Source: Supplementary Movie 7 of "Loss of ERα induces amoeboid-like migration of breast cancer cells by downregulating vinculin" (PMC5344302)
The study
The authors alter oestrogen receptor alpha or the focal adhesion protein vinculin in human breast cancer cell lines, and study invasion, migration mode and metastasis in culture and in mice.

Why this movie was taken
It is one of a set of example movies from the comparison of control and CRISPR vinculin-deleted (Cas9-vinculin) MCF-7 cells, in which cells were grouped by the size and lifetime of their protrusions. The caption does not say which of the two genotypes is shown. Cells were embedded in Matrigel overnight; Matrigel with 10% serum was placed to the right of the observation point as chemoattractant. Imaging is label-free phase holography (HoloMonitor M4, 40x objective), single greyscale panel; there is no fluorescent marker, and brightness generally reflects optical thickness. The methods state one image every 2 min, played at 15 frames per second; no clock is printed. The scale bar is 44.3 µm in full.

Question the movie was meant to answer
What, if anything, changes at the cell edge over time, how large and long-lived are any protrusions, and do the cells change shape or position?

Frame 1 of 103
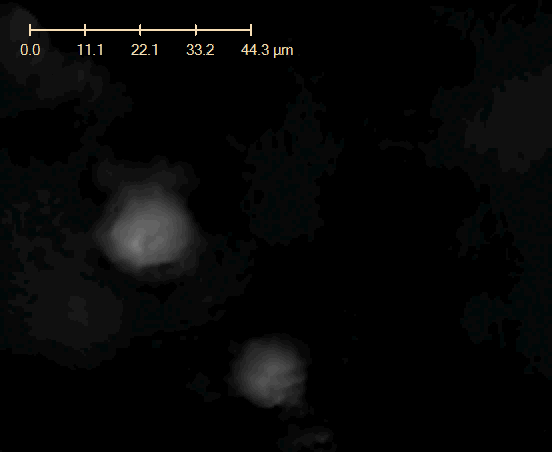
Two MCF-7 cells, oestrogen-receptor-positive breast cancer cells of epithelial origin, sit apart from each other in Matrigel, a laminin- and collagen IV-rich gel. Each cell's shape reflects a contest between its actomyosin cortex, which pulls it toward a sphere, and whatever pushes the membrane out: actin polymerisation in lamellipodia, or internal pressure in blebs where the cortex weakens or detaches. Vinculin normally links talin, on matrix-bound integrins, to actin, so contractile force reaches the matrix and adhesions strengthen. Losing it is expected to weaken that coupling and might shift cells toward rounded, bleb-driven movement. The experiment asks how large and lasting the protrusions are with or without vinculin, while serum offers an attractant to the right; this cell's genotype is not given.

At the start both cells are compact and rounded, about 15–20 µm across and optically thickest centrally, which suggests cortical tension dominates over spreading. The larger cell is not perfectly round: a low, thin shelf extends a few micrometres from its upper margin, and a fainter rim lies beneath. These may be shallow protrusions, though uneven phase background could contribute. Neither cell has an obvious protrusion toward the serum. One frame cannot show whether these edges are moving.

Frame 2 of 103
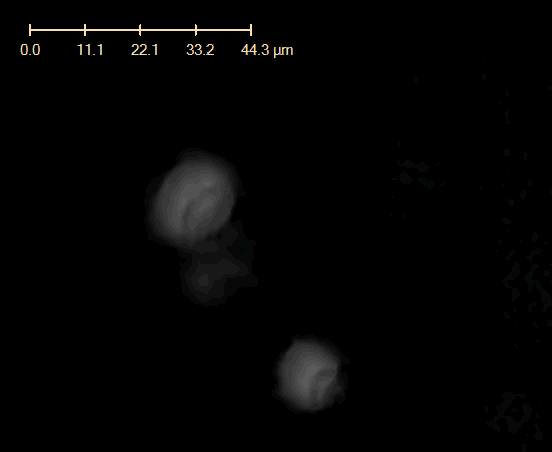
The larger cell now has a broad, thin lobe on its lower side, about 12 µm long and nearly as wide as the cell body, while the shelf on its upper margin has gone. If the lobe belongs to the cell, its low optical thickness fits a flattened actin-rich sheet better than a fluid-filled bleb, which would usually look more domed. It might also be membrane left behind as the body shifted, or thin material beside the cell. The earlier upper shelf was therefore either short-lived or uneven background, which is much weaker here.

Both bodies moved right by roughly 8–9 µm, toward the serum side. Such a matching jump within the nominal 2 min is far too fast for MCF-7 crawling, so shared gel or stage displacement is likelier than chemotaxis. The larger cell also shifted about 7 µm upward relative to its neighbour, away from its lobe, and became more oval; this could reflect its own movement or uneven gel deformation. The smaller cell stays rounded, without a comparable protrusion.

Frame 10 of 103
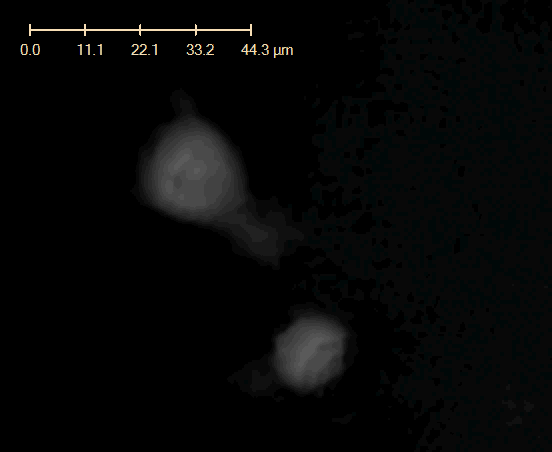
Both cells are repeatedly pushing out and withdrawing broad lobes, so earlier doubt about the larger cell's lobe eases: membrane left behind or stray material would not vanish and reform like this. Over a nominal 16 min, its first lobe swings toward the serum side and disappears, a thin shelf comes and goes above, and the cell is briefly almost round. A smooth, domed lobe about 10–12 µm long then appears below within one 2-min interval; over the next images the lobe lies on the lower serum-facing flank and narrows.

The domed outline could be a bleb, filled by pressure where the cortex weakens. Speed does not decide it: blebs grow within tens of seconds (PMC9337749), faster than this sampling. Twice the protrusion has turned along the edge instead of retracting in place, which actin-driven lamellipodia also do in other spreading cells, as lateral waves around the circumference (PMC3914813). Actin sheets and blebs therefore both remain possible.

The smaller cell also extends fainter, short-lived lobes in changing directions. Both bodies shift upward about 4–6 µm, mostly together, so protrusion is producing little clear migration. This cannot establish vinculin genotype.

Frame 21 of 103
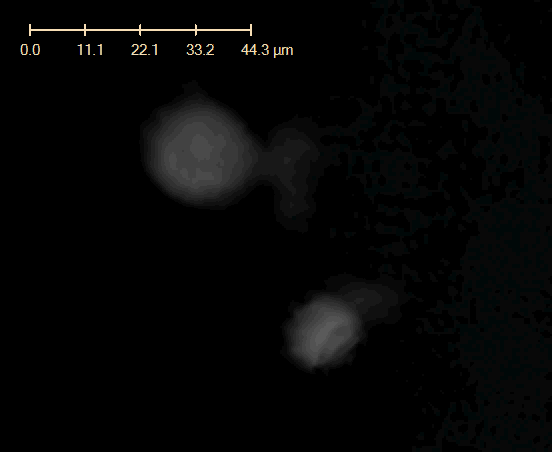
Both cells keep rebuilding their edge instead of settling on one front. Over a nominal 22 min, the larger cell's serum-facing lobe thins to a taper and is lost, and by 6 min a thick lobe about 14 µm long has burst from the opposite, upper side as the dense body narrows to about 13 µm. Cytoplasm evidently fills the lobe at the body's expense. Within 2 min that lobe forks into two thin arms, then shrinks, and two protrusions coexist below and toward the serum. A round, necked bulb on the serum side finally spreads into a lobe reaching about 14 µm, with a flared end roughly 20 µm wide. Each site lasts only minutes, so no single region seems to hold the actin and myosin machinery as a stable leading edge.

The flared, irregular and optically thin end fits a flattened actin-driven sheet, or a bleb squeezed and deformed by the gel.

The smaller cell withdraws its rear lobe and now extends one toward the serum. Both cells pointing that way is suggestive, but one moment is not chemotaxis: the bodies stay rounded and shift only about 4–5 µm, mostly together, so adhesions probably transmit little traction.

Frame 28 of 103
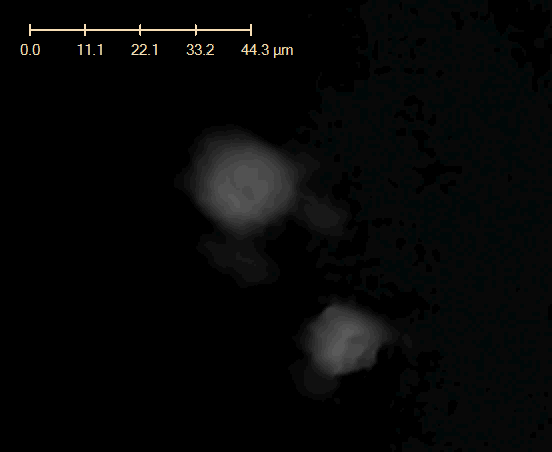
The larger cell moves its protrusion around its perimeter and may then turn one into displacement. Over a nominal 14 min it withdraws its flared serum-side lobe within about 4 min, opens a lobe below, then one facing away from the serum. Each new site lies next to the last, as if activity were travelling along the edge; in other cells actin-driven protrusions travel this way (PMC3914813). It next pushes out a lobe on its lower serum-facing flank, which swells in one 2-min step into a bulb optically thicker than the other lobes. That thickening suggests cytoplasm flowing in and would fit a bleb here; the faint, ragged lobes below look more like sheets.

In the last interval the body jumps about 8 µm toward this bulb, while its neighbour moves only 2–3 µm. The lobe shortens and thins as its tip stays nearly in place, and the opposite lobe withdraws. Probably the tip was anchored or wedged in the gel while cortical contraction brought the body forward, although uneven gel slippage remains possible.

The smaller cell loses its serum-facing lobe within 2 min and redirects faint lobes mainly below, weakening the earlier hint that both cells were orienting to serum.

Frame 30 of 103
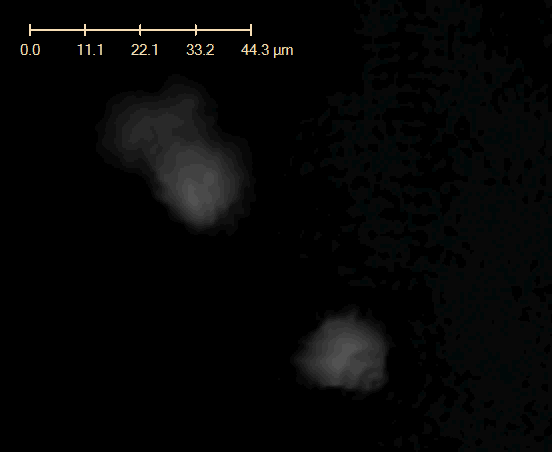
The larger cell reverses polarity, throwing its biggest protrusion so far away from the serum. Within one nominal 2-min step it loses the lower and serum-facing lobes and opens a broad lobe from its upper, opposite flank, reaching about 15 µm beyond the dense body. This lobe is optically thicker than most earlier ones, and by the next step its front divides into two rounded bulges while the dense body shrinks and narrows to about 12 µm. Cytoplasm has clearly moved into the protrusion. Contraction pushing it through a weakened cortex would make this a large bleb; actin growth with cytoplasm flowing in behind could look the same without an actin label.

In the second step body and lobe shift together about 8 µm away from the serum, while the neighbour moves only about 1–2 µm. The earlier step toward the serum was therefore not sustained migration; local gel slippage could contribute to both jumps. The smaller cell withdraws its faint lower lobe and stays compact, so the two cells are not repolarising together.

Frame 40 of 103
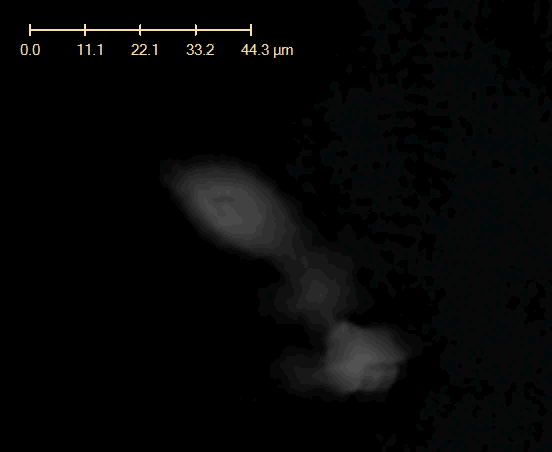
The larger cell swings its polarity back toward its neighbour and the serum side. Within a nominal 4 min the large lobe facing away from serum forks and shrinks to two faint remnants, and the dense body widens again, its area rising about 40%, as expected if contraction returns the cytoplasm. Thin, ragged lobes then probe the serum-facing and lower sides, each lasting only minutes, and a narrow arm briefly points away from serum. One 2-min step at about 16 min is decisive: a broad, thick lobe swells out toward the neighbour as the body dims and shrinks, so cytoplasm flows into it, whether pressure or actin growth leads.

Over the next 4 min the body elongates into a spindle and moves about 8–9 µm that way, against roughly 3 µm for its neighbour. The lobe narrows into a neck with a thin, flared end that reaches the neighbour's edge. Its tip advances with the body, so no fixed anchor is evident. MCF-7 cells carry E-cadherin, but this could be optical overlap rather than contact. The smaller cell still switches its faint lobes from side to side.

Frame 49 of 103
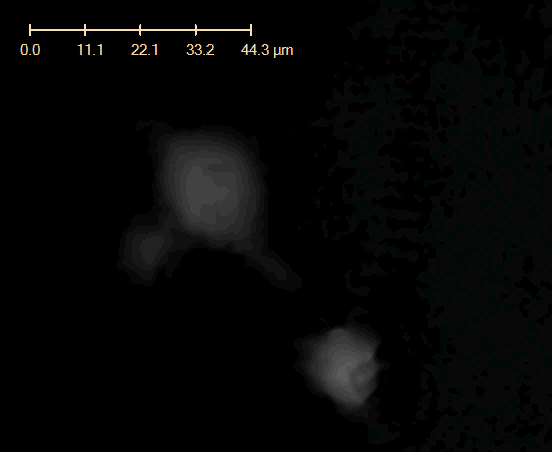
The larger cell gives up its reach toward its neighbour, then partly reopens it while pushing out elsewhere. Over the first nominal 6 min the flared end disappears, the neck thins and then shortens to a stub, and a clear gap opens. The apparent contact at frame 40 therefore formed no lasting junction, or was only overlap.

By 10 min the body is compact, with broad, thin shelves on its upper side. One 2-min step later, a roughly 12 µm club emerges along the earlier path, perhaps where the gel had already been pushed aside. Over the next 6 min it thins into a narrow finger whose tip ends within a few micrometres of where it began. Cytoplasm may be draining back from a protrusion whose tip is held in the gel or stiffened by actin. Meanwhile the upper-rear lobe withdraws and a necked, rounded bulb appears below, away from serum; its outline would suit a bleb, but nothing here reports its cortex.

The body becomes rounder but ends only about 5 µm away from serum, so these protrusions still produce little sustained migration. The smaller cell stays compact, with brief, faint lobes.

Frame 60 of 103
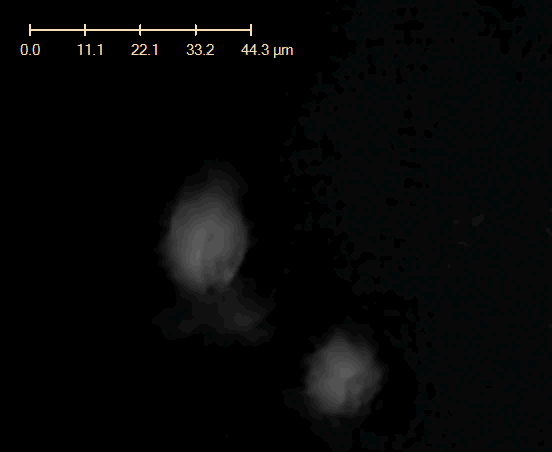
The larger cell still holds no lasting front, and its body now lurches rather than migrates steadily. Within a nominal 4 min the thin finger is gone and the bulb at the lower rear has been followed by a necked club directly below, so protrusion again shifts along the edge. A lobe opens on the opposite side at 6 min and the club is gone by 8 min; thin lobes then return below, and the body stretches between a broad lobe facing its neighbour and a thicker extension opposite.

Two bulbs then open on its upper rear side and the body recoils about 9 µm that way, part of the rise being shared with its neighbour, into a compact form with thin corner lobes. In the last 4 min it reverses: a lobe about 17 µm long opens below, and the body shifts about 12 µm down while its neighbour moves about 3 µm. The lobe's lower limit stays nearly in place as it broadens into a ragged, thin sheet about 20 µm wide, with a tapered cap behind. This suggests a briefly held front with contraction bringing the body forward, although local gel slippage remains possible.

Net displacement is nearly sideways to the serum direction, giving no sign of chemotaxis. The smaller cell stays rounded, with brief, faint lobes changing sides.

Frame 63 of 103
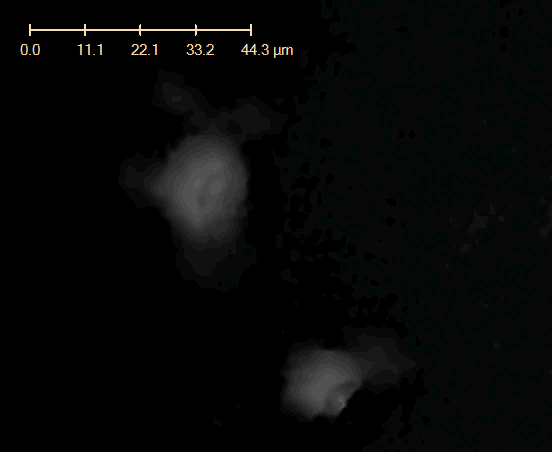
The larger cell reverses again, cancelling most of the roughly 12 µm downward shift just reported. In the first nominal 2 min its ragged lower lobe shrinks to faint remnants while the upper cap broadens. By 4 min a necked lobe reaches nearly 20 µm above the dense body, with a second at the upper flank facing away from serum. Cytoplasm must flow in to fill them, driven by cortical contraction or drawn in behind growing actin.

In the last step the dense body moves about 8 µm up into the lobe base, while the lobe's outer limit and the trailing edge below stay nearly in place. The cell therefore seems to move its thick contents, probably including the nucleus, within a nearly fixed outline, which argues against gel slippage here. The upper lobe thins and splits, and a thin skirt remains behind.

The smaller cell now extends its clearest lobe so far, about 12 µm toward serum, but its body shifts about 2–3 µm the other way, so this is not yet chemotaxis.

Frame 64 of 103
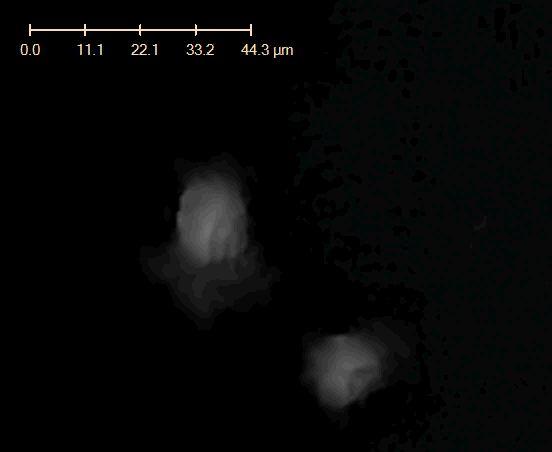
The larger cell flips its polarity again, turning the thin skirt it had left behind into its main protrusion within one nominal 2-min step. The upper lobes and the lobe facing away from serum collapse, pulling the upper limit back about 17 µm. The lower skirt meanwhile widens to roughly 28 µm and advances about 8 µm. The dense body drops about 7 µm toward it, narrowing and becoming slightly thicker optically. Contraction of the upper cortex probably drives the contents downward through a retained, weakly resisting region. The new lobe's thin, angular outline could be an actin sheet or a gel-deformed bleb. Notches at its junction with the body may be membrane folds or phase-reconstruction errors.

The nearly fixed outline noted at frame 63 therefore lasted only one step, and that upward move is largely undone.

The smaller cell's body moves about 5 µm, mainly toward its serum-facing lobe, whose outer limit barely advances while the lobe fades. Opposite vertical shifts argue against shared drift, but one step is not chemotaxis.

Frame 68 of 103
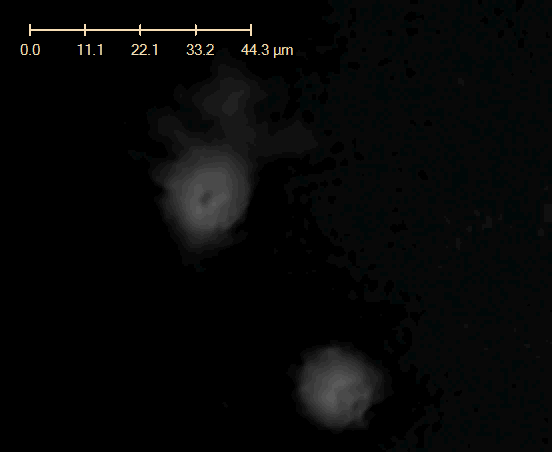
The larger cell takes its lower lobe back into the body, then protrudes from the opposite, upper side. In the first nominal 2 min the broad lower sheet breaks up into a narrow arm facing away from serum and a small, thinly necked bulb, and by 4 min only traces remain. The body meanwhile widens to about 17–19 µm and rounds up, as expected if contraction returns the cytoplasm.

By 6 min a necked lobe has opened above while the body stays put, so protrusion comes before movement. In the last step the lobe's front advances about 10 µm, the body about 8 µm and the rear about 7 µm, while the neighbour barely shifts. Unlike frame 63, the whole outline moves, so this is brief translocation or local gel slippage. The lobe thins and branches into three arms spanning about 33 µm, perhaps actin sheets or blebs forced through gel gaps.

The smaller cell loses its serum-facing lobe within 2 min, briefly probes below and rounds up again, so neither cell sustains movement toward serum.

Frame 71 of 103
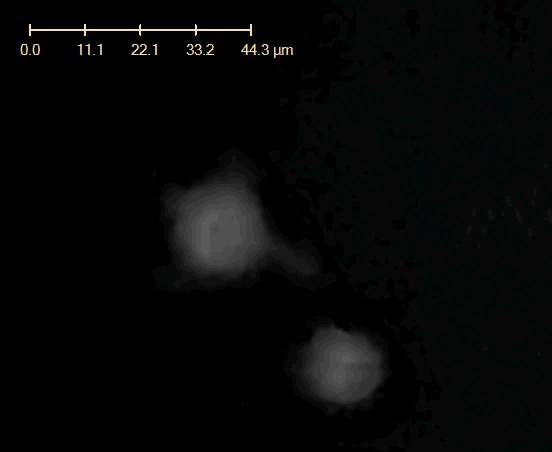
The two cells converge as each pushes out a lobe and then brings its body after it. In the first nominal 2 min, the larger cell loses most of its three-armed upper lobe and opens a thin one below, about 14 µm long, while its dense body hardly descends. The smaller cell opens a necked lobe of about 10 µm on the side toward its neighbour. Each lobe draws cytoplasm from its cell; whether contraction or actin growth leads is not visible.

Over the next 4 min, the larger body follows its lobe about 7 µm down, largely undoing the ascent at frame 68. The lobe fans into thin arms, then shrinks to a skirt and a narrow arm toward its neighbour. The smaller cell withdraws its lobe and moves about 5 µm that way, its clearest protrusion-led step so far.

Opposite movements rule out shared drift as the whole explanation, though gel pulled between the cells could contribute. The faint lobes nearly meet at 4 min, but no lasting contact forms. Neither cell moves mainly toward serum.

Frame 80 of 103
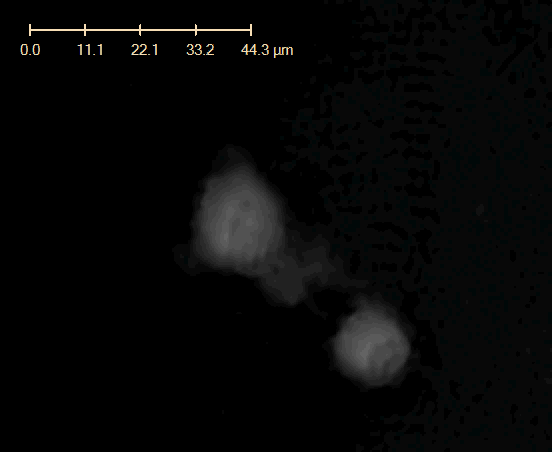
The larger cell repeatedly empties into and refills from much the same broad flank, below and toward its neighbour. Over a nominal 18 min, the dense body is narrow, about 13–14 µm wide, while the largest lobes are out (6 min and 16 min). In between, near 12 min, it swells to roughly 17–20 µm, with only a small bulb remaining there, and by 14 min that flank is closed. This alternation fits cytoplasm moving into the lobe and being pulled back by contraction. Renewed opening on one side suggests a lasting soft spot, a cleared gel path or renewed actin growth, although the first lobe turns from the serum side to directly below within 2 min.

The body jumps about 6 µm up and away from serum just before the second large lobe opens, with the flank still closed, then moves back about 2 µm toward that lobe as it opens and about 5 µm serumward in the last step, mostly shared with its neighbour. It therefore gives no clear sign of lobe-led traction.

The convergence at frame 71 did not last: the bodies separate by about 11 µm within 4 min, then return almost to their earlier spacing. The smaller cell switches faint lobes and ends about 7 µm serumward and upward, but over half comes in the final shared step, so gel or stage drift may contribute.

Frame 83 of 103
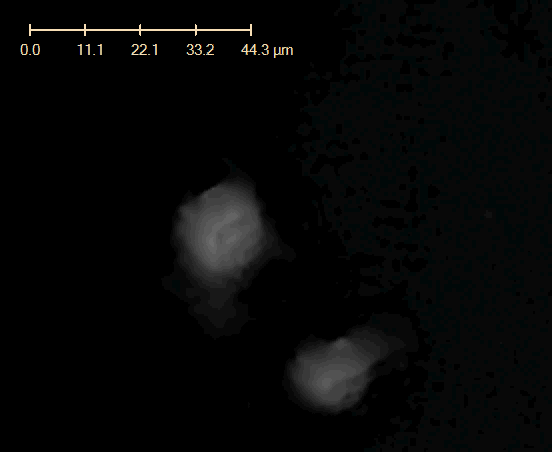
The smaller cell now makes one of its clearest protrusion-led moves, away from serum. It first opens a faint lobe on its lower, rear side, and within the next nominal 2 min its body moves about 10 µm, mainly rearward, absorbing the lobe. Its neighbour shifts only 2–3 µm, in a different direction, so shared drift cannot explain this. Contraction behind a brief matrix hold is likely, although local gel slippage is possible. The cell then reverses, opening a lobe of about 11 µm upward toward serum, but its earlier serumward gain is already more than undone.

The larger cell swells as its lobe drains to thin, forked remnants, then narrows as a necked lobe reopens on nearly the same flank. This supports a lasting soft spot or cleared path, yet by the final frame that lobe is a stub and a lower one dominates. In that last step both bodies move about 4–5 µm together, down and away from serum, probably gel or stage drift.

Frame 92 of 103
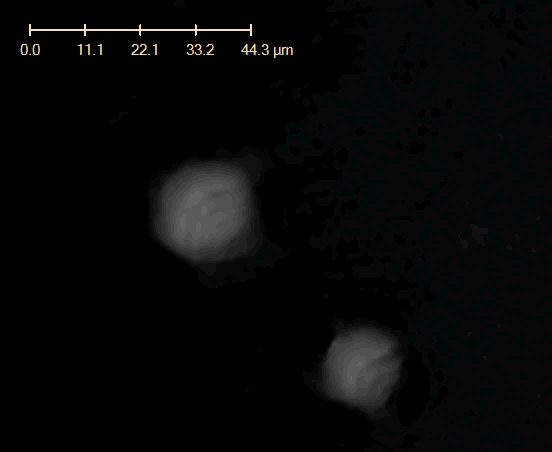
The larger cell draws in most of its lobes and becomes more compact, probably because cortical contraction returns cytoplasm to the body faster than new protrusions form. Its lower lobe persists, much reduced, to a nominal 6 min, then shrinks to small bulbs by 8 min as the body swells to about 20 µm and smooths. The rest is mostly small bulbs, notably one above, and thin skirts. At 14 min, however, a lobe about 9 µm long opens on the lower, neighbour-facing flank and is gone 2 min later. The habitual flank can therefore still protrude, but now only briefly.

The smaller cell follows its serum-facing lobe about 9 µm within 4 min, then returns after extending a faint rear lobe, so that step is again undone. In the final 2 min each cell moves about 5 µm toward a faint lobe already present, the smaller serumward and the larger up and away. Their opposite motion excludes shared drift alone, but not uneven gel slippage, and shows no common chemotactic response.

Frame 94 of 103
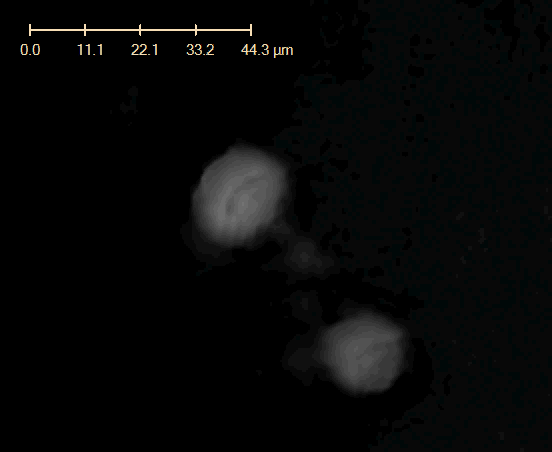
The larger cell ends its mostly compact phase by opening a broad lobe along its serum-facing flank, reaching down toward its neighbour. Within one nominal 2-min step this lobe spans about 20 µm and reaches about 10 µm out, while the body narrows only slightly. Its wide return on nearly the flank that opened briefly 4 min before frame 92 supports a preferred site there, whether a weak cortex, a cleared gel path or local actin growth.

In the next step the body becomes slightly thicker optically and shifts about 6 µm serumward and upward, partly into the space the upper lobe occupied. The lower part shrinks to a faint bulb on a thin neck, displaced about as far as the body, so it was probably not a fixed anchor. The smaller cell shares only about 2–3 µm of upward motion, so shared drift could explain part of the rise but not the serumward shift; local gel slippage remains possible.

The smaller cell opens faint lobes rearward and toward its neighbour, but no contact is evident.

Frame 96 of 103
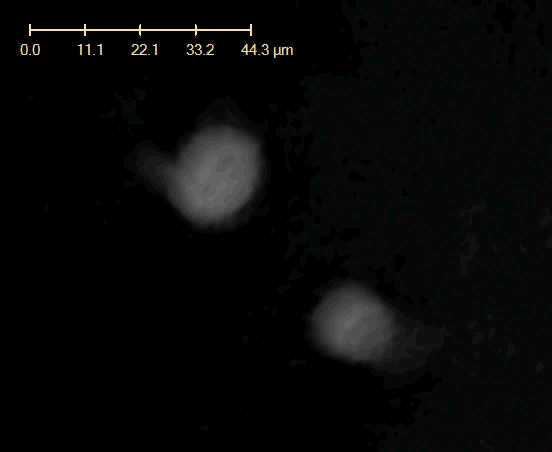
The larger cell briefly loosens its edge at several sites, then draws in again with one main lobe pointing away from serum. Within the first nominal 2 min, its necked bulb toward the neighbour disappears, the dense body narrows from about 18 to 15 µm, and thin lobes open above, behind and below. In the next step most of these withdraw and the body rounds up, leaving a low cap above and a tapered lobe about 10 µm long at the rear flank. Several sites therefore protrude at once before contraction probably returns most of the cytoplasm. The neighbour-facing flank is closed again, so its activity is intermittent.

The smaller cell absorbs its rearward and neighbour-facing lobes within 2 min, then opens a broad, faint lobe of about 10 µm toward serum. Its body does not clearly follow. Both bodies end about 6 µm away, mostly through shared rearward and upward motion, so gel or stage drift may explain much of it.

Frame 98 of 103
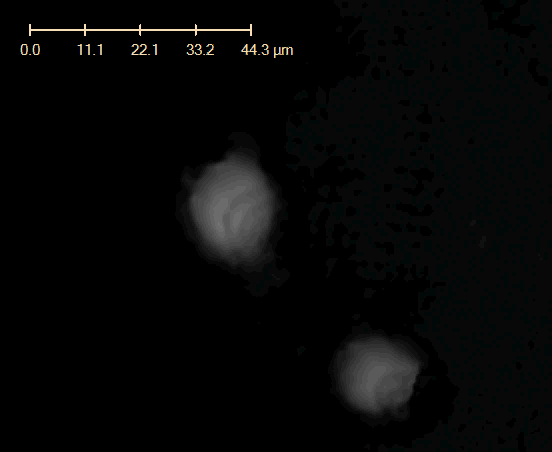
The smaller cell now follows its serum-facing lobe: in the first nominal 2 min its body moves about 8 µm serumward and down, while the lobe's limit advances less and its broad sheet shrinks to a stub. The neighbour shifts only about 3 µm with little serumward component, so shared drift cannot explain the whole step. A brief hold on the gel with contraction behind it is likely, though local slippage is possible. By 4 min the lobe is gone and the serumward gain stops. The body's sharp serum-side edge could be a phase-reconstruction error.

The larger cell withdraws its rear lobe within 2 min and opens a thin lobe of roughly 8 µm toward its neighbour, the intermittently used flank again. Its body then moves about 6 µm that way, but the lobe tip shifts similarly and both cells share about 4 µm of downward motion, so drift probably contributes. It ends elongated, with small lobes above and behind, so protrusion is again not confined to one front.

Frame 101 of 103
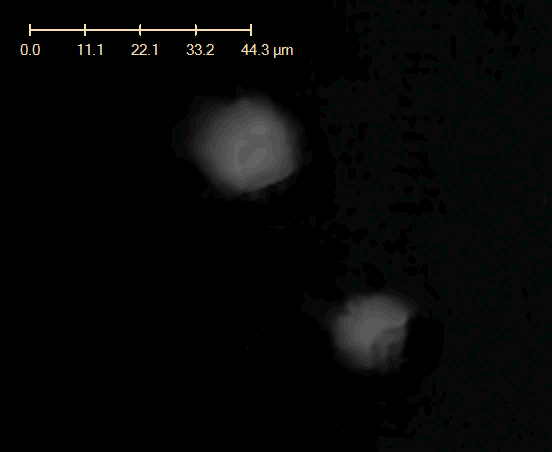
The larger cell turns one more lobe into a short step toward serum, then closes up. Within the first nominal 2 min it withdraws its thin lower lobe and opens a broad, faint one of about 8 µm on the lower serum-facing flank, again near the intermittently used site. In the next step its body moves about 5 µm serumward and swells to roughly 20 µm, while the lobe's outer limit barely advances and the rear margin follows. The neighbour hardly shifts, so contraction behind a briefly held front is likely, though local gel slippage is possible. By 6 min only a thin shoulder remains, on the upper rear flank.

The smaller cell narrows and opens a faint rear lobe, which reaches about 7 µm by 4 min and then shrinks as its body moves about 3 µm rearward.

In the last step both cells rise about 8 µm together, almost certainly gel or stage drift, not migration.

